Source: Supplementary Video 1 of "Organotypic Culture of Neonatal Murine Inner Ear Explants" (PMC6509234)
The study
A protocol paper. The authors dissect cochlear and vestibular organs from early postnatal mice (ideally P0-5) and culture them in serum-free medium on porous Millicell inserts, without adhesive. Cultures are then used for staining, hair cell counts or electrophysiology.

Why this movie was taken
It is an instructional film of one manual step, the transfer of a dissected cochlear explant to the Millicell membrane (optically transparent PTFE, 0.4 µm pores). The tissue is handled in Neurobasal-based (NB) solution with a wide-bore pipette, a smaller pipette and forceps. The text mentions the organ of Corti, Reissner's membrane, the tectorial membrane and the modiolus as parts of the explant. No stain, fluorescent marker or drug treatment is described for this step. Text cards with instructions appear, including at the start and end. The exact age and genotype of the animal, magnification, scale and frame timing are not stated; the view is probably through a dissecting microscope.

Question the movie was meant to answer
How is a cochlear explant moved to and arranged on the culture membrane, and how do its position, orientation and shape change during handling?

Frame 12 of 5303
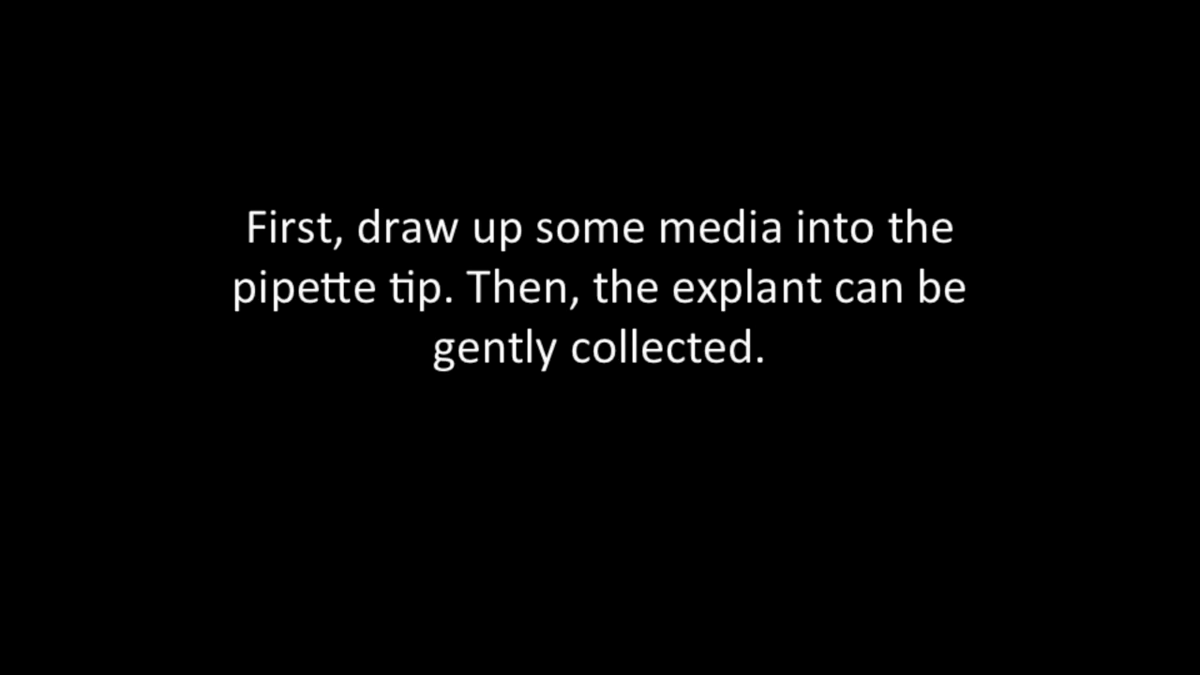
The system is a neonatal mouse cochlear explant: the coiled sensory epithelium of hearing, cut free of its bony capsule but still alive. In the organ of Corti, one row of inner and three rows of outer hair cells sit among supporting cells on the basilar membrane. In the intact ear, sound-driven motion of that membrane against the overlying tectorial membrane deflects the hair bundles and opens mechanotransduction channels, and spiral ganglion neurons, whose central axons run through the modiolus, carry the signal to the brain. Reissner's membrane normally roofs the duct, keeping potassium-rich endolymph over the hair bundles; dissection ends that separation.

In the first postnatal days the mouse cochlea is still maturing and uncalcified enough to dissect whole, which probably helps it survive in culture. The movie will test mechanics rather than signalling: whether this soft, curved ribbon can be moved and laid flat without tearing or folding, with its hair cells facing up.

No tissue is visible yet, so its condition cannot be judged. The card instructs that media be drawn into the tip before the explant is gently collected, presumably so that fluid cushions the epithelium and keeps it from sticking to dry plastic or meeting an air interface.

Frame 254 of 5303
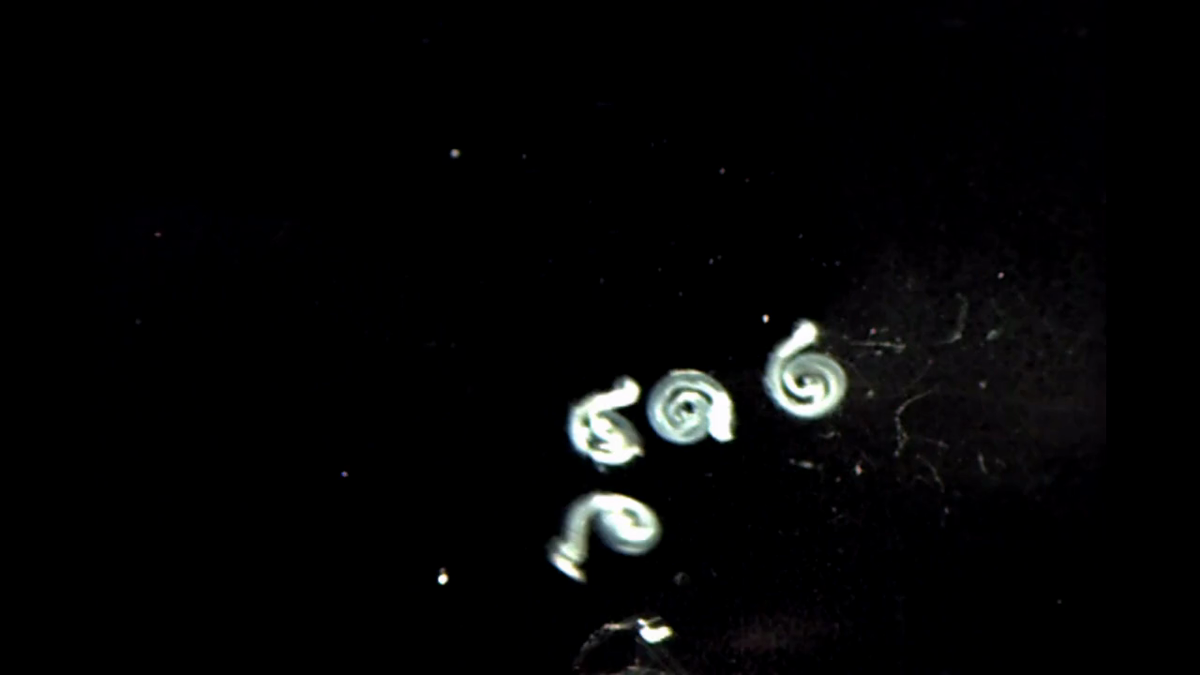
Four cochlear explants now lie free in solution, and each keeps its spiral after losing the bony capsule. The coil must therefore be held by the soft tissue itself, probably by the extracellular matrix of the basilar membrane and spiral limbus together with whatever modiolar tissue remains. In three of them the turns wind inward in the same sense, while the lowest appears to wind the opposite way. It may come from the opposite ear or be lying upside down, which matters because the hair cells must end up facing upward.

The projecting outer end of each is probably the base, and the centre the apex. In the mature cochlea these ends encode high and low frequencies, so preserving the whole ribbon preserves that map. The two most open spirals look largely continuous, whereas the other two are tilted or partly folded. Light scatter from unstained tissue shows gross shape, not hair cells or their viability. No explant has visibly been collected yet.

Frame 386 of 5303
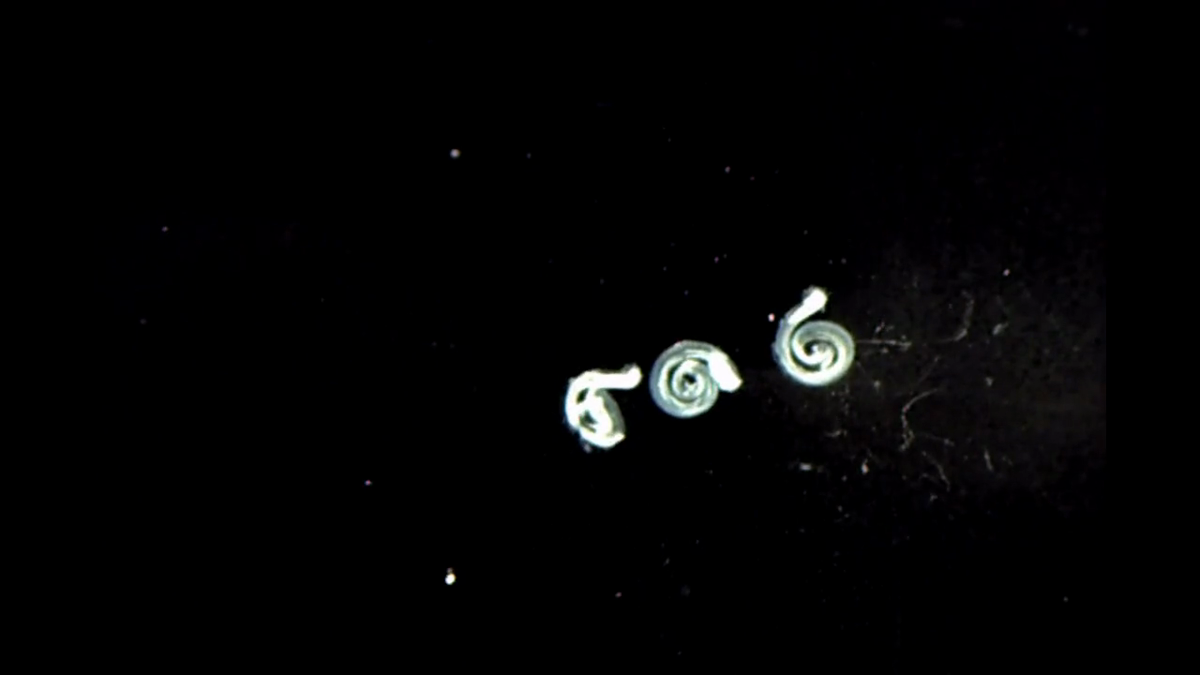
The lowest explant has been collected. The pipette mouth came up against its coiled, probably apical end, and the explant entered the bore coil first while its free basal arm bent and swept round behind it. A bright mass is then visible travelling up inside the bore, so the coil folded enough to pass. As the pipette approached, the explant had drifted toward its neighbours and turned more face-on, still winding opposite to them, which supports the earlier reading of an opposite ear or an inverted explant.

These movements are passive: the tissue has no muscle, and fluid currents carry it. The three remaining explants stay coiled as they drift after the pipette withdraws, the left and middle ones also turning, so weak flow moves them without unwinding them. The ribbon thus seems pliable at its free basal end and steadier where the turns support one another. A wide bore presumably limits bending and shear on the epithelium and hair bundles, but damage at that scale cannot be seen here.

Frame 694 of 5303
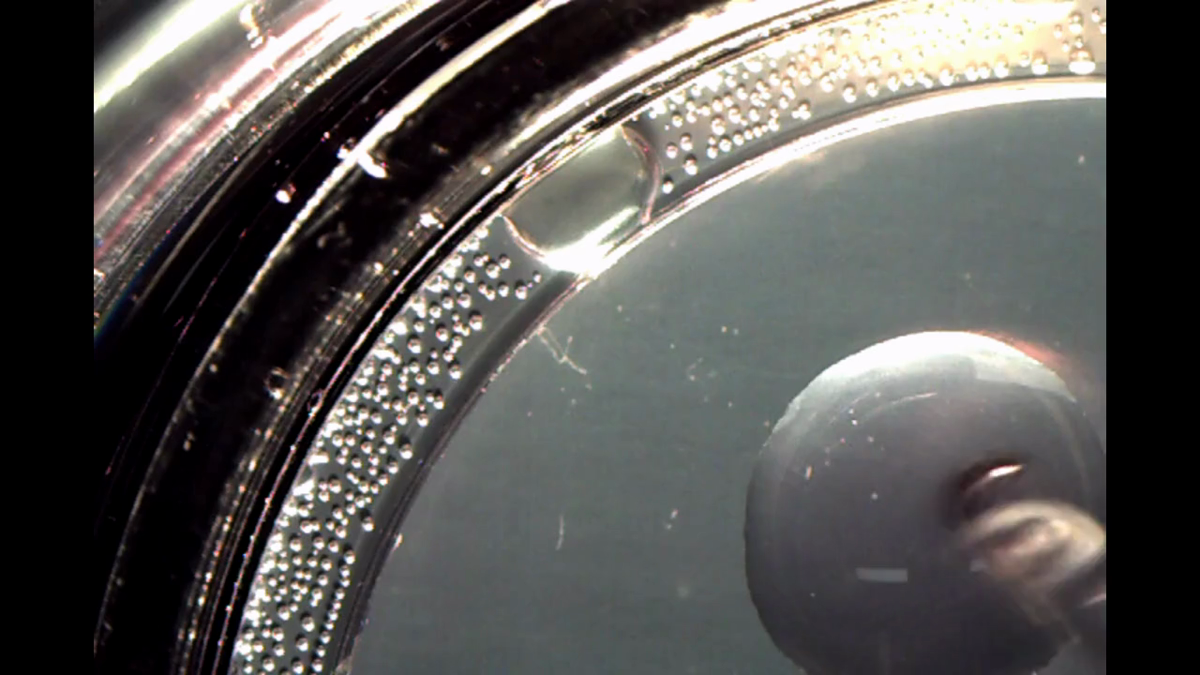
The explant is being moved from free suspension to the surface where it will be cultured. A rounded pool of medium now sits on the membrane with the pipette tip over it, but no coil can be made out in it, so the tissue may still be in the tip. The pool probably keeps the epithelium wet and afloat, so that it can be turned before it settles.

The card wants Reissner's and tectorial membranes uppermost, which puts the basilar membrane side down and the hair bundles up. Once the blood supply is cut, the cells depend on diffusion: medium can reach them through the 0.4 µm pores, and oxygen through a thin fluid layer above. Without adhesive, the underside must make its own attachment, and an inverted explant would press its bundles against the plastic.

The card also qualifies my first note: Reissner's membrane is evidently kept, although the cut duct probably no longer holds endolymph apart.

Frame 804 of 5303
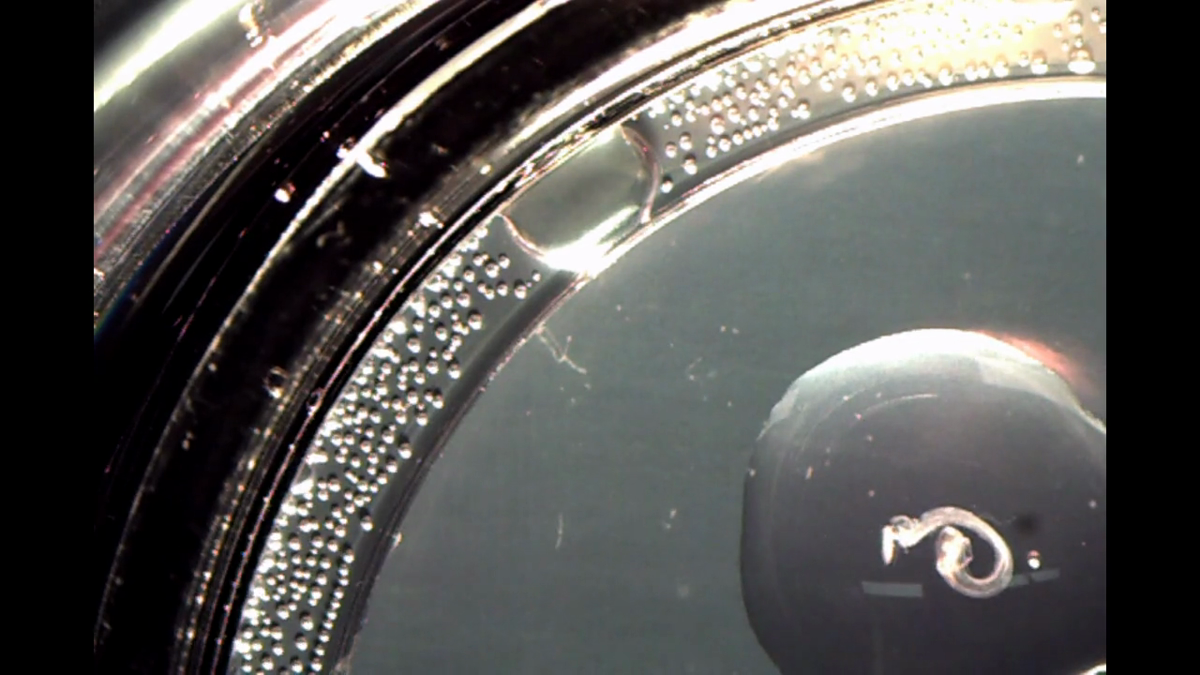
The explant has come through the transfer with its spiral intact and now lies in the pool, so it was indeed still in the pipette earlier. It emerges beside the tip and shifts slightly there. Once the tip withdraws, it stays almost motionless, which suggests that it has settled or that the currents have died away. It is too early for adhesion: cells generally need hours to anchor, so the tissue probably remains free to be turned.

The ribbon sweeps from a bent, irregular outer end, probably the base, around a wide turn to a dense centre, probably the apex. That curvature survived suction and expulsion, consistent with the matrix of the basilar membrane and limbus holding it. The bright centre probably contains overlapping or upright turns, perhaps with modiolar tissue. The epithelium is therefore not evenly flat, and folded regions would make poorer contact with the membrane. Which face is uppermost, and whether hair cells were damaged, cannot be told here.

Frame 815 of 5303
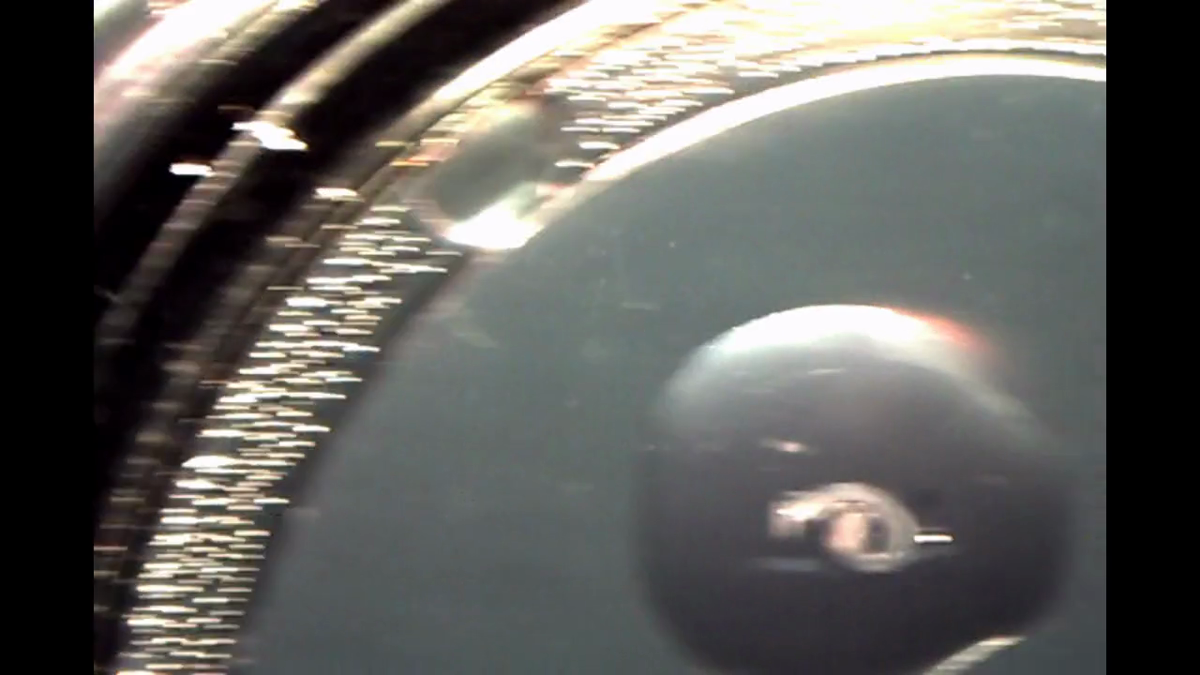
The explant keeps its place in the pool while the whole view shifts: insert, pool and tissue all move by a similar amount in the same direction, so either the dish or the camera is being repositioned, and the tissue is not moving by itself. If the dish is what moved, the explant was carried along without visibly sliding or swinging. That would fit a coil resting on the membrane, but it does not prove contact, because a soft tissue suspended in a small, shallow pool would also travel with its fluid. It says nothing for adhesion, which still seems too early.

The ribbon appears shorter and its turns seem to merge, but motion blur accounts for this, so it should not be read as the coil tightening or folding. The outer end and dense centre remain recognisable, and there is no sign that the explant has been turned or flattened yet.

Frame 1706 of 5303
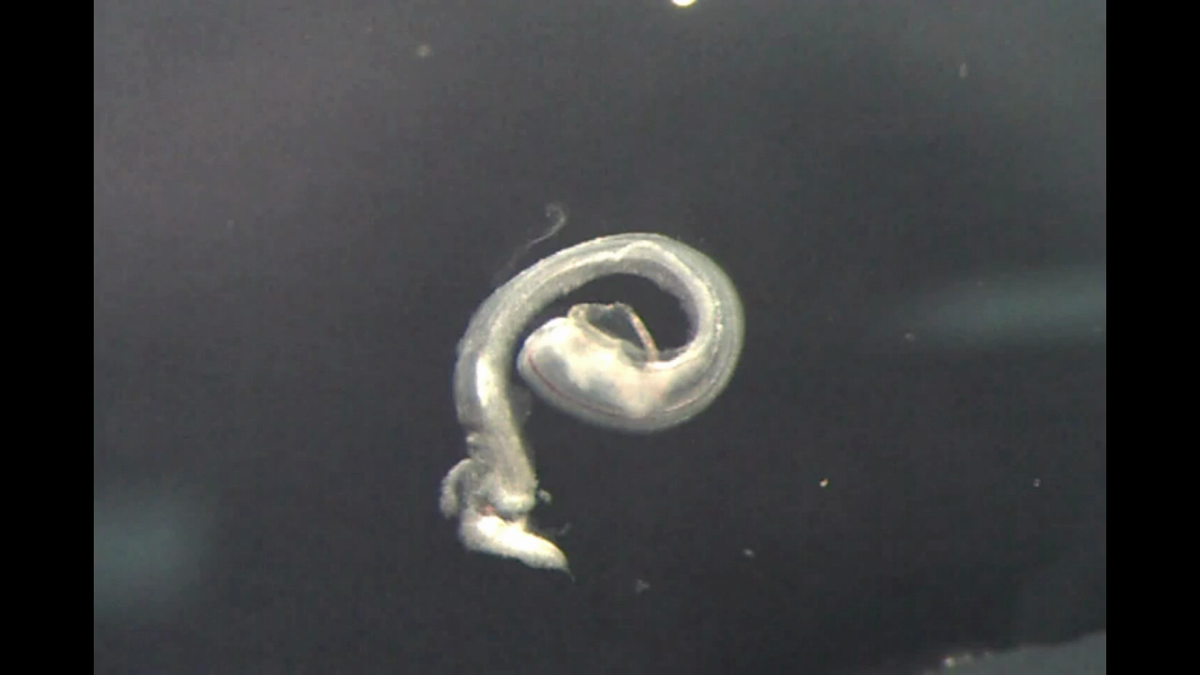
The explant is still unanchored and pliable: with the pipette beside it and the pool broadening, probably from added medium, its basal arm swings through well over a right angle around the coil and then about half-way back. In the middle of this the coil briefly tips nearly edge-on and its loop narrows, then it settles face-on and reopens. Its earlier stillness was therefore not adhesion. It winds the same way before and after, so it was turned and tilted but not left flipped. Once the pipette is gone it lies still, and only magnification and focus change.

The closer view shows a continuous ribbon with bands along its length, as expected of a tissue built in parallel strips: limbus, sensory epithelium and, if retained, lateral wall. A thin red line along the inner turn is probably a vessel with trapped red cells. The centre looks like one broad, thick end with a fold and strand, perhaps Reissner's membrane or modiolar tissue; tilted inner turns hidden beneath it would look the same. The presumed base remains ragged and bent, and a fine curled thread trails from the outer margin. Hair cells are not resolved.

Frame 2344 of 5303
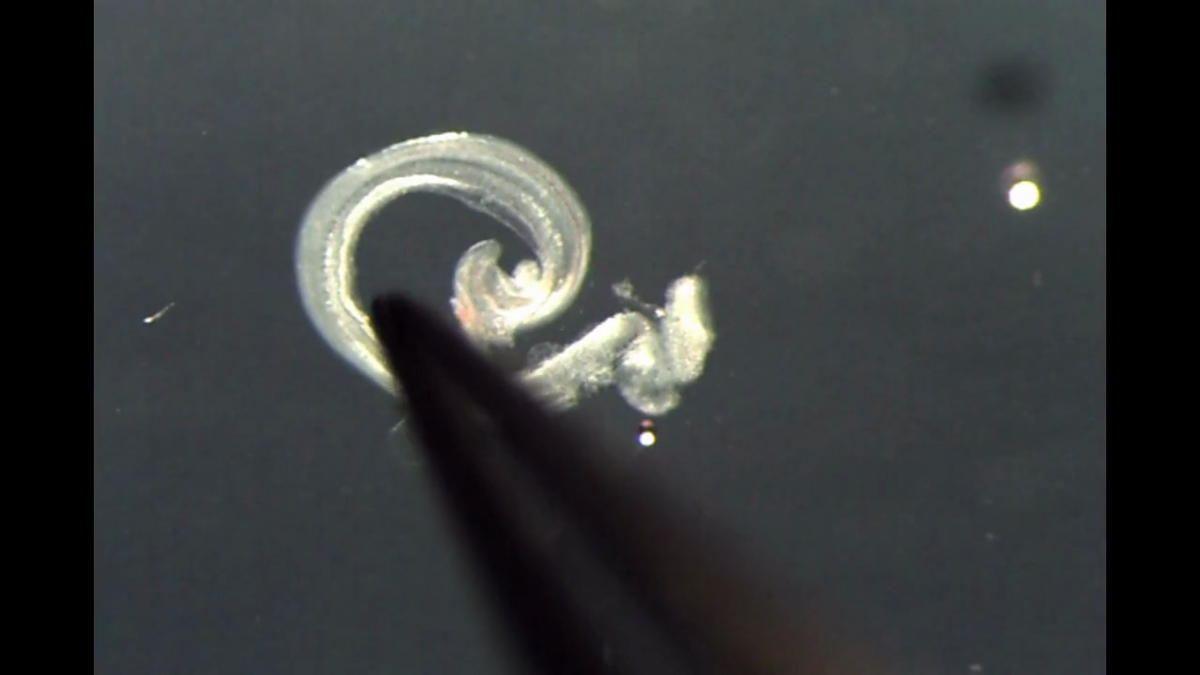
The explant is being uncoiled in steps, and its turns separate without a visible break. It first wound nearly two turns, with the outer arm close around a small inner coil. The forceps open across the coil several times. At each opening the loop stretches, and when the tips close or lift the ribbon springs part of the way back, yet some opening remains. Meanwhile the presumed basal end swings clockwise, briefly lying against the apical turn before coming clear. The winding sense is unchanged, so it was spread rather than flipped. The tissue is therefore partly elastic, with a matrix that bends before it tears, but its resting shape also shifts even in medium, through rearrangement, friction or slight yielding.

Separating the turns should let each stretch of epithelium reach the membrane and exchange nutrients and oxygen; overlapping turns could also obscure or press on hair bundles. The basal end still looks crumpled, and a filmy strand along the inner edge may be loosened membrane or connective tissue.

This is probably the same explant as before the text card: the same curled thread trails from its outer margin about a quarter turn from the base and moves with it. A small hooked apex now shows, so the thick centre probably hid tilted inner turns.

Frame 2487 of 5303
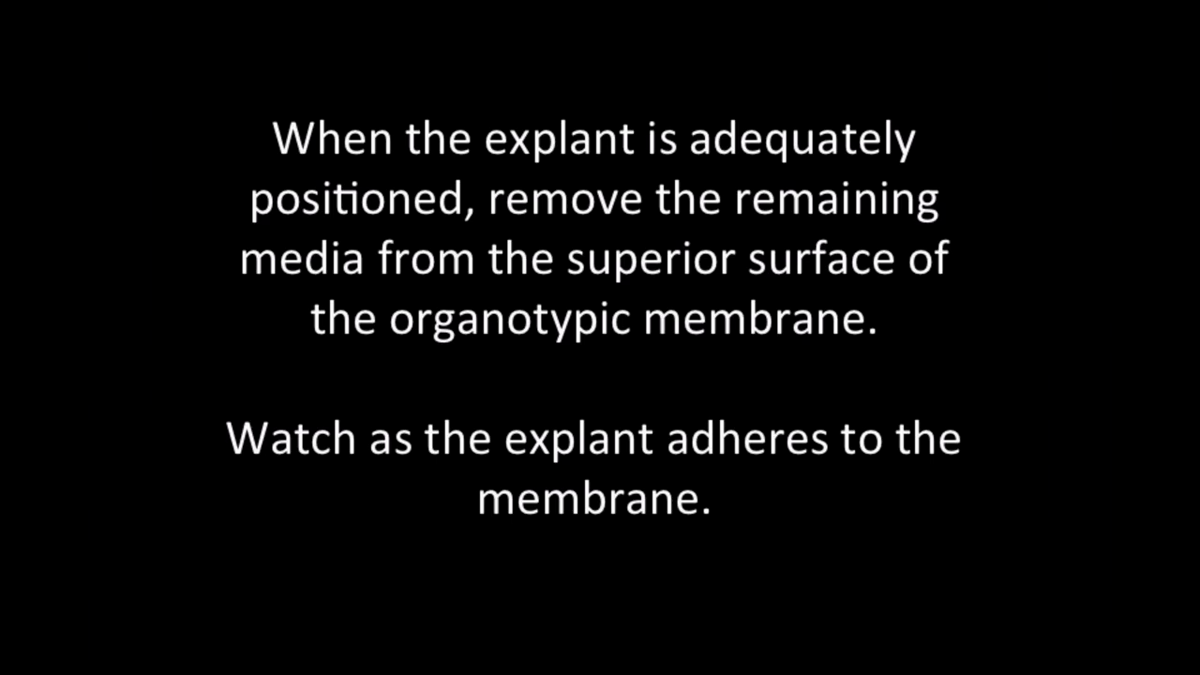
The explant springs back again after another stretch. As the forceps tips spread inside the loop, the ribbon bends around them and the loop lengthens; when they close and withdraw, it returns to a smooth curve, its longest extent within a few per cent of its value before this stretch, with no visible break. Unlike the earlier spreadings, this one adds little lasting opening, as if the coil has reached a new resting shape. So the coil is elastic as well as pliable, probably because matrix in the limbus and basilar membrane stores the strain, although basilar membrane fibres are still thin, widely spaced and poorly aligned soon after birth (PMC8027603). It then barely moves, resting open, with its parallel bands clear and the outer arm separated from the inner coil. The presumed base stays crumpled, and the hooked apex trails a short strand, perhaps loose connective tissue.

The card now calls for removing the medium so that the explant adheres. This qualifies my estimate of hours: initial attachment is probably physical, with surface tension pressing the tissue onto the membrane, while cell-made anchorage would follow later. Adhesion is not yet shown.

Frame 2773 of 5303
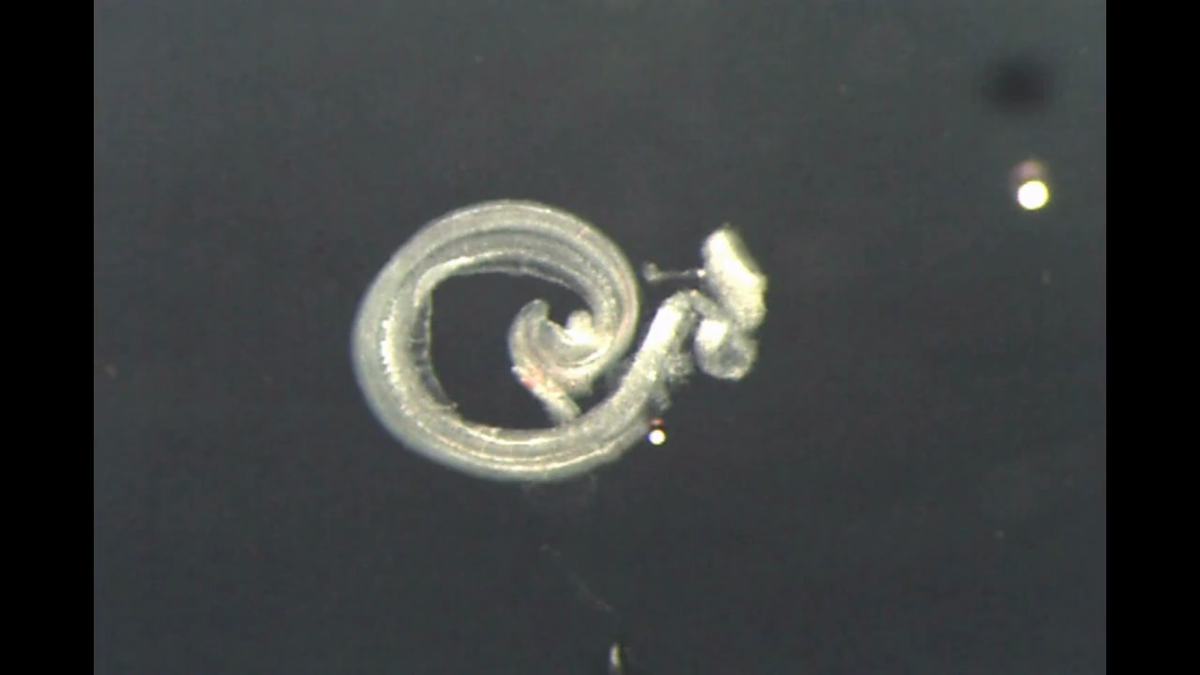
The explant keeps its open spiral and its overall size, but a narrow gap has opened along its inner, modiolar edge while the card was shown. That edge was a close double line before; now a fine strand stands off from the ribbon there, joined to it by short threads. Spiral ganglion fibres enter from this side, so these could be cut neurites, but a thin membrane or torn connective tissue lifting away is equally plausible. Only one view of the tissue follows the card, so what opened the gap and whether any medium has gone cannot be told, and adhesion still cannot be judged. Bright reflections suggest that a liquid surface remains and that the tissue is wet and held only weakly.

The ribbon keeps its parallel bands around the wide turn, so the spread arrangement holds without forceps. That fits a relaxed elastic coil, though contact with the membrane could also help. The hooked apex stays inside the loop, its short strand almost reaching the outer turn, with a reddish patch that is probably trapped blood.

The presumed base is still folded into lobes. If it stays so when the fluid is removed, it will probably be pressed down folded, with poorer contact there than along the flat turn.

